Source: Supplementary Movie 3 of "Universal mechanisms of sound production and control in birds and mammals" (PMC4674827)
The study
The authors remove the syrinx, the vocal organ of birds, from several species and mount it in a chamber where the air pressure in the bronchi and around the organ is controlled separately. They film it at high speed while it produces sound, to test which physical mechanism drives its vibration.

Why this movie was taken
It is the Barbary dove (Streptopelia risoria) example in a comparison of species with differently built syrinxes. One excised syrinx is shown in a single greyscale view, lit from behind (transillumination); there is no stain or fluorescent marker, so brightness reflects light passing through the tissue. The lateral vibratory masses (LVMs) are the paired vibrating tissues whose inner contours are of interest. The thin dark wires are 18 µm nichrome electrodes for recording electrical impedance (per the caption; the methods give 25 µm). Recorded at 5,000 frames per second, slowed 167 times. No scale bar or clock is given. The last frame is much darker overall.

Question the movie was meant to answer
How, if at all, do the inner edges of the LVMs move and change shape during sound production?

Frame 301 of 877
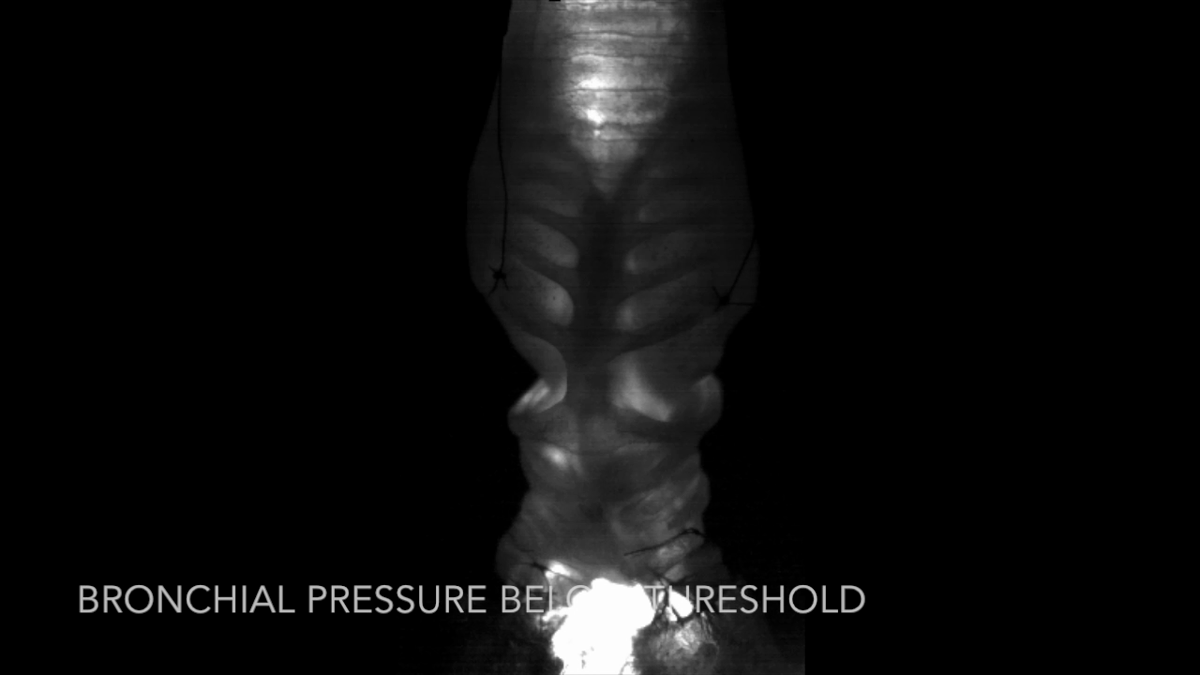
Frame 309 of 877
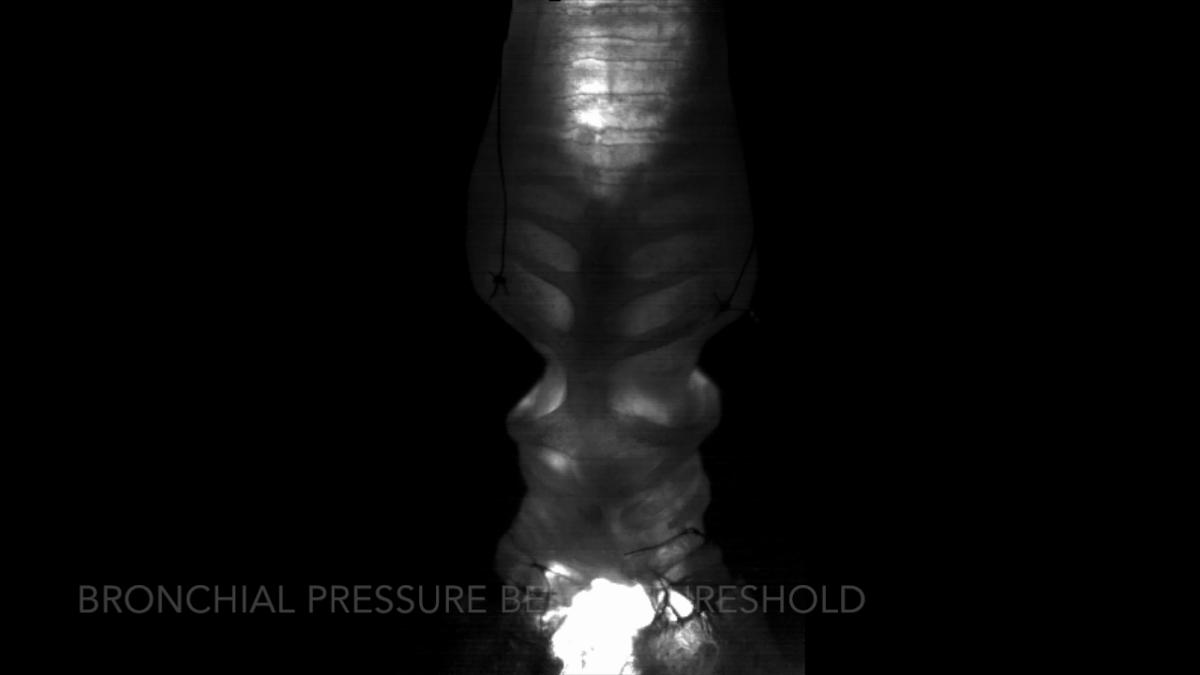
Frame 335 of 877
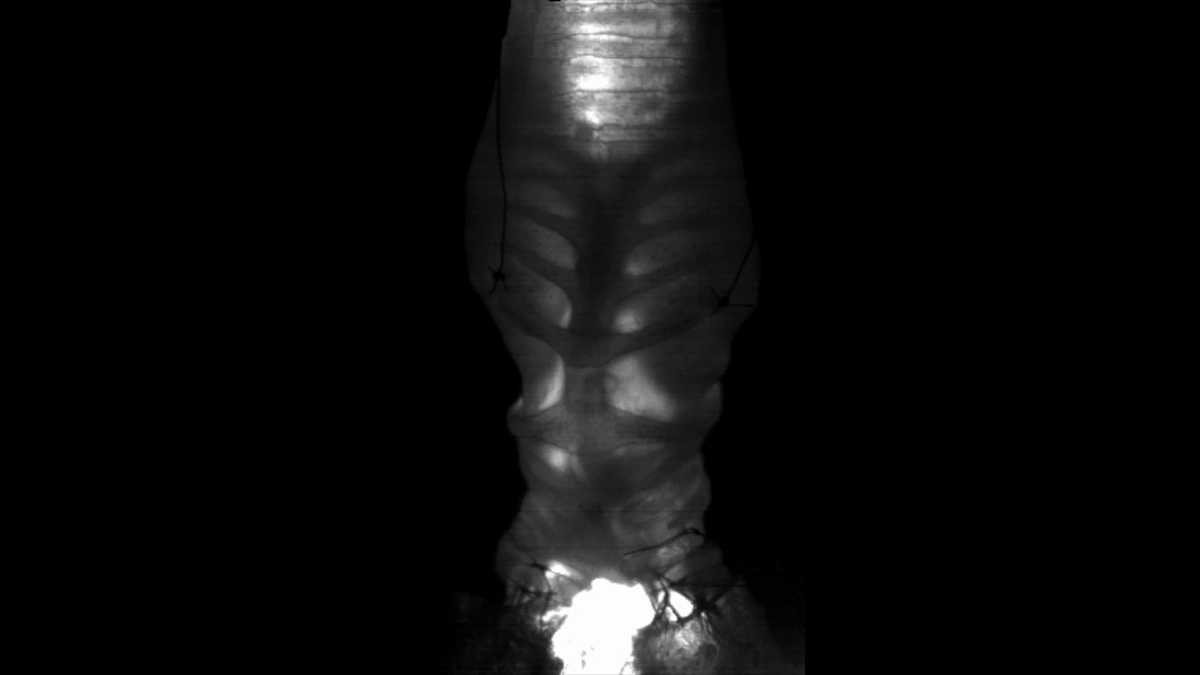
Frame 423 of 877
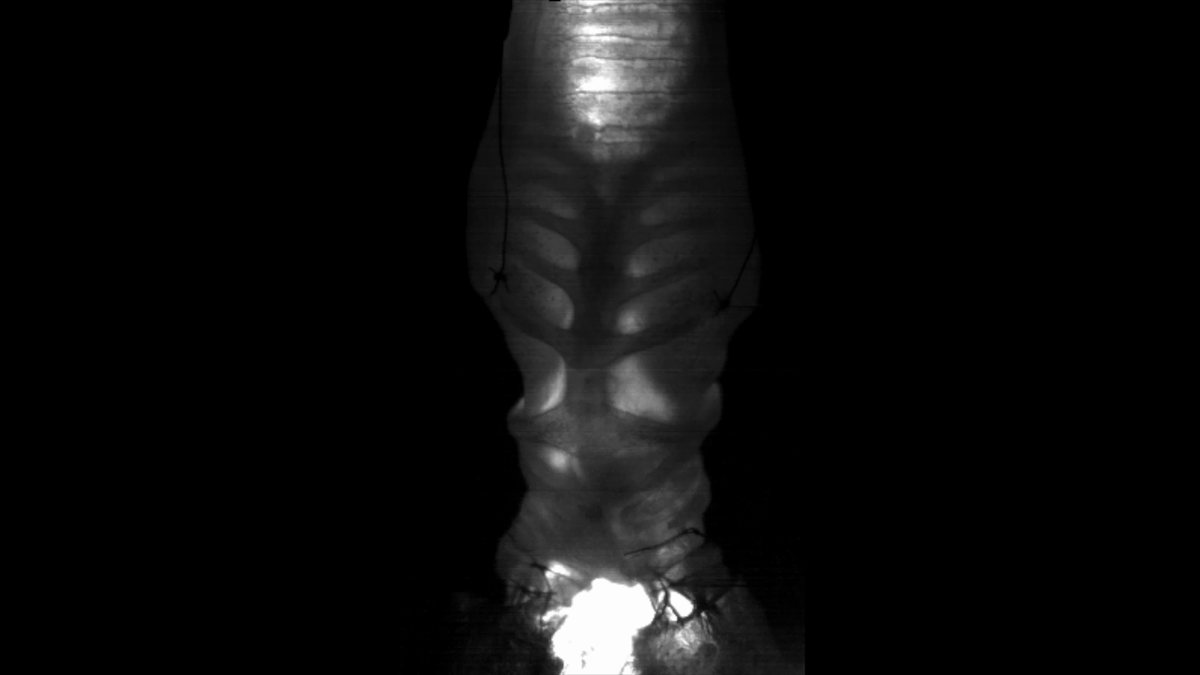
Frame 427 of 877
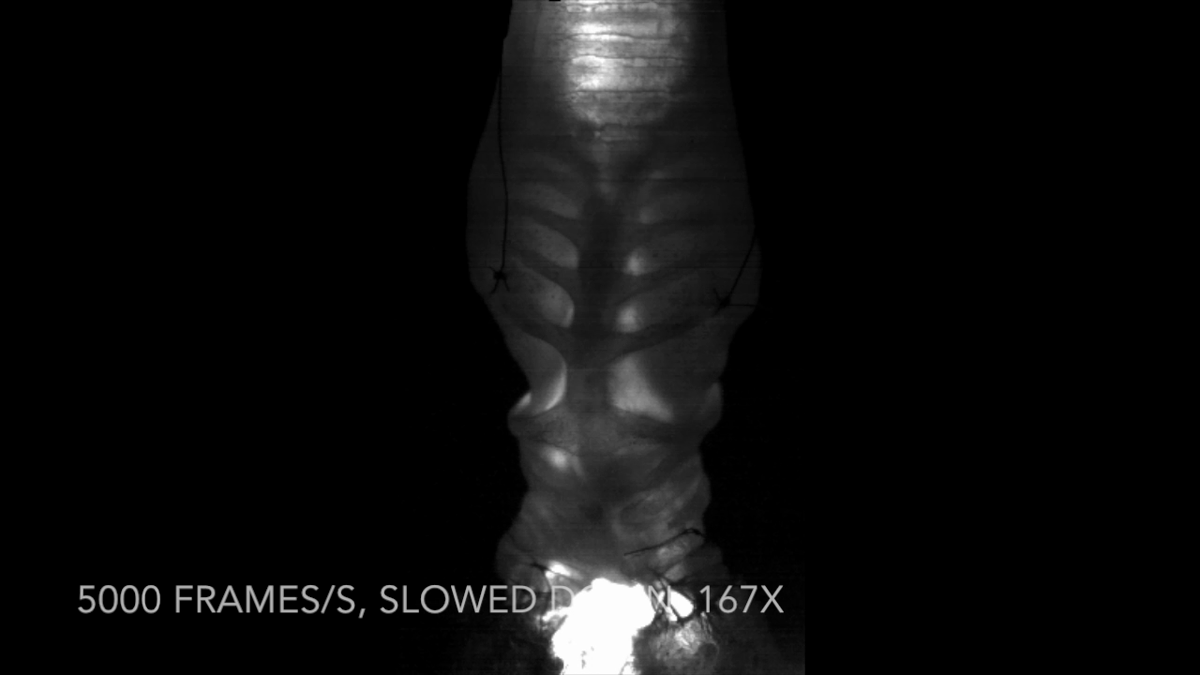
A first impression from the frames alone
The full LVM wave seems to skip whole beats, as if gated by a faster waist rhythm. Seen: by the notes, full waves start near frames 293, 339, 425-427, 559 and 603, giving gaps of about 46, 87, 133 and 44 frames. The long gaps are close to two and three times the short one. During lapses the waist still folds every 3-6 ms, often about half the full-wave period, and a small dent appears midway through refilling after the first event. Inference: the waist may be a faster oscillator, with the full LVM wave normally launched on every second waist cycle (2:1 locking) and sometimes missing. The 11 ms gap around frame 680 would be a phase slip, roughly three waist cycles. Known: coupled oscillators near onset, including asymmetric vocal folds, show subharmonics and intermittency. Only about five intervals bear on this and the waist folds are uneven, so the ratios could be chance.

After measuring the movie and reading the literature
Dove voice organ falters before settling into rhythm
In one filmed start of vibration in a removed dove voice organ, the big travelling tissue wave dropped out three times while the lower end kept folding inward faster and unevenly; two of the three gaps were near whole beats and one was not.

A dove's syrinx sounds when air drives a wave up its paired vibrating masses. The first reader saw that wave drop out early in the movie and proposed that it skips whole beats, gated by a faster waist rhythm. Deciding that needs longer records with sound and pressure, which I did not have. This is one onset with three lapses.

The lapses are real. The lower trachea darkens before 10 of 10 full-wave folds and before none of 8 other folds. Waves begin at frame 295, drop out for about 17, 27 and 11 ms, and run regularly from frame 705. In all three lapses both sides of the waist keep folding, 3.2-3.6 ms apart in the first and 4.4-5.2 ms in the second. There are no jumps or repeats in the frames.

Whole-beat gating is not established. Two of three gaps are near integers; the third is 1.2 beats, and chance gives such closeness about one time in ten. Two of three fold counts are even (4, 5, 2); the five includes a weak fold at 507, so this alone does not defeat the idea. The supposed slip near 680 contains two folds, not three. More telling, the waist runs at about 2.5 and 1.5 times the wave rate in the two long lapses. The refilling shoulder follows the large fold by 2.8-3.2 ms in 6 of 6 measured cycles although fold intervals range from 7.2 to 9.6 ms. The wave also precedes its own large fold in 10 of 10 cases.

My preferred reading, at about even odds, is competition between the full wave and a smaller, faster vibration. Three results weaken it: brightness near the cranial end varies as much in lapses as in full waves, the fold at 533 is full-sized without a wave, and refolds in lapses come later than the regular shoulder. A single oscillator making incomplete waves remains a serious rival: the caudal gap was less filled before 8 of 8 failures (70-88 against 99-128), a partly circular measure.

Pigeon and tinamou movies are regular but show no onset. The parts of the paper I read, and Figures 1, 3, 4, 5 and 6, do not report lapses; the claim that the wave was always present rests on four other species. Mode changes under rising flow are known in the canine larynx, and locking can need long steady records to establish. What remains new is one imaged dove example, its cause untested.

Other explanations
1) 2:1 locking, waist gating the wave (first reader). For: near-integer gaps in 2 of 3 lapses; even fold counts in 2 of 3, with the third count uncertain; a dent in 7 of 7 regular refills; a good single-base fit to the first five gaps; 256 Hz with 128 Hz late on, though any non-sinusoidal periodic motion gives this. Against: one lapse of 1.2 beats; lapse rates about 2.5 and 1.5 times the wave rate; shoulder delay nearly constant while the cycle shortens; time from last tracked fold to the next wave 18-36 frames; the wave precedes its own large fold by 1.6-2.8 ms in 10 of 10. Not excluded. Likelihood 0.15.
2) One oscillator starting unevenly, each small fold an incomplete wave. For: less filled gap before 8 of 8 failures; cranial modulation persists in lapses; full-sized fold at 533. Against: fairly even fast spacing within lapses. Likelihood 0.3.
3) Left-right desynchronisation. Against: right lags left by one sample-to-sample step (0.4 ms) in lapses and regular motion, correlation 0.92 and 0.88. Likelihood 0.03.
4) Editing, lighting or overlay artefact. Against: outer contours move and frame differences are smooth. Likelihood 0.02.

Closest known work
Nearest opened: PMC9009716 (passages): mode changes under rising airflow in an in vivo canine larynx, usually preceded by slightly greater amplitude and cycle-length perturbation; it also recounts mode jumps in excised canine larynges. Same: changes of vibration pattern in a flow-driven vocal organ. Differs: larynx, sustained frequency jumps, very early onset excluded.
PMC11966158 (opened, passages): oscillator-theory review of onset, damped transients, subharmonics and p:q locking in larynx and syrinx; warns that telling locking from biphonation can need long, stationary recordings.
PMC4674827 (opened in part): source; the regular wave only.
PMC8018220 and PMC11966155 (not opened, abstracts only): irregular rabbit larynx vibration; two vibration modes in monkey larynges.
Left as new: one dove syrinx onset in which the imaged wave lapses for 11-27 ms while waist folding goes on.

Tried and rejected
First crop cut off the left side; traces redone at x350-850. Random-ratio test of whole-beat gaps: inconclusive. Time from last tracked fold to the next wave: broad. Left-right desynchronisation: not found. Component traces for ostrich, zebra finch and cockatiel were dominated by captions and fades and not used. Not run, no calls left: return maps, shuffled intervals, odd frames, Figures 2 and 7. Not possible here: sound, impedance, pressure, a second dove. Six literature searches found no open paper on dove syrinx onset lapses; work outside that collection may exist.

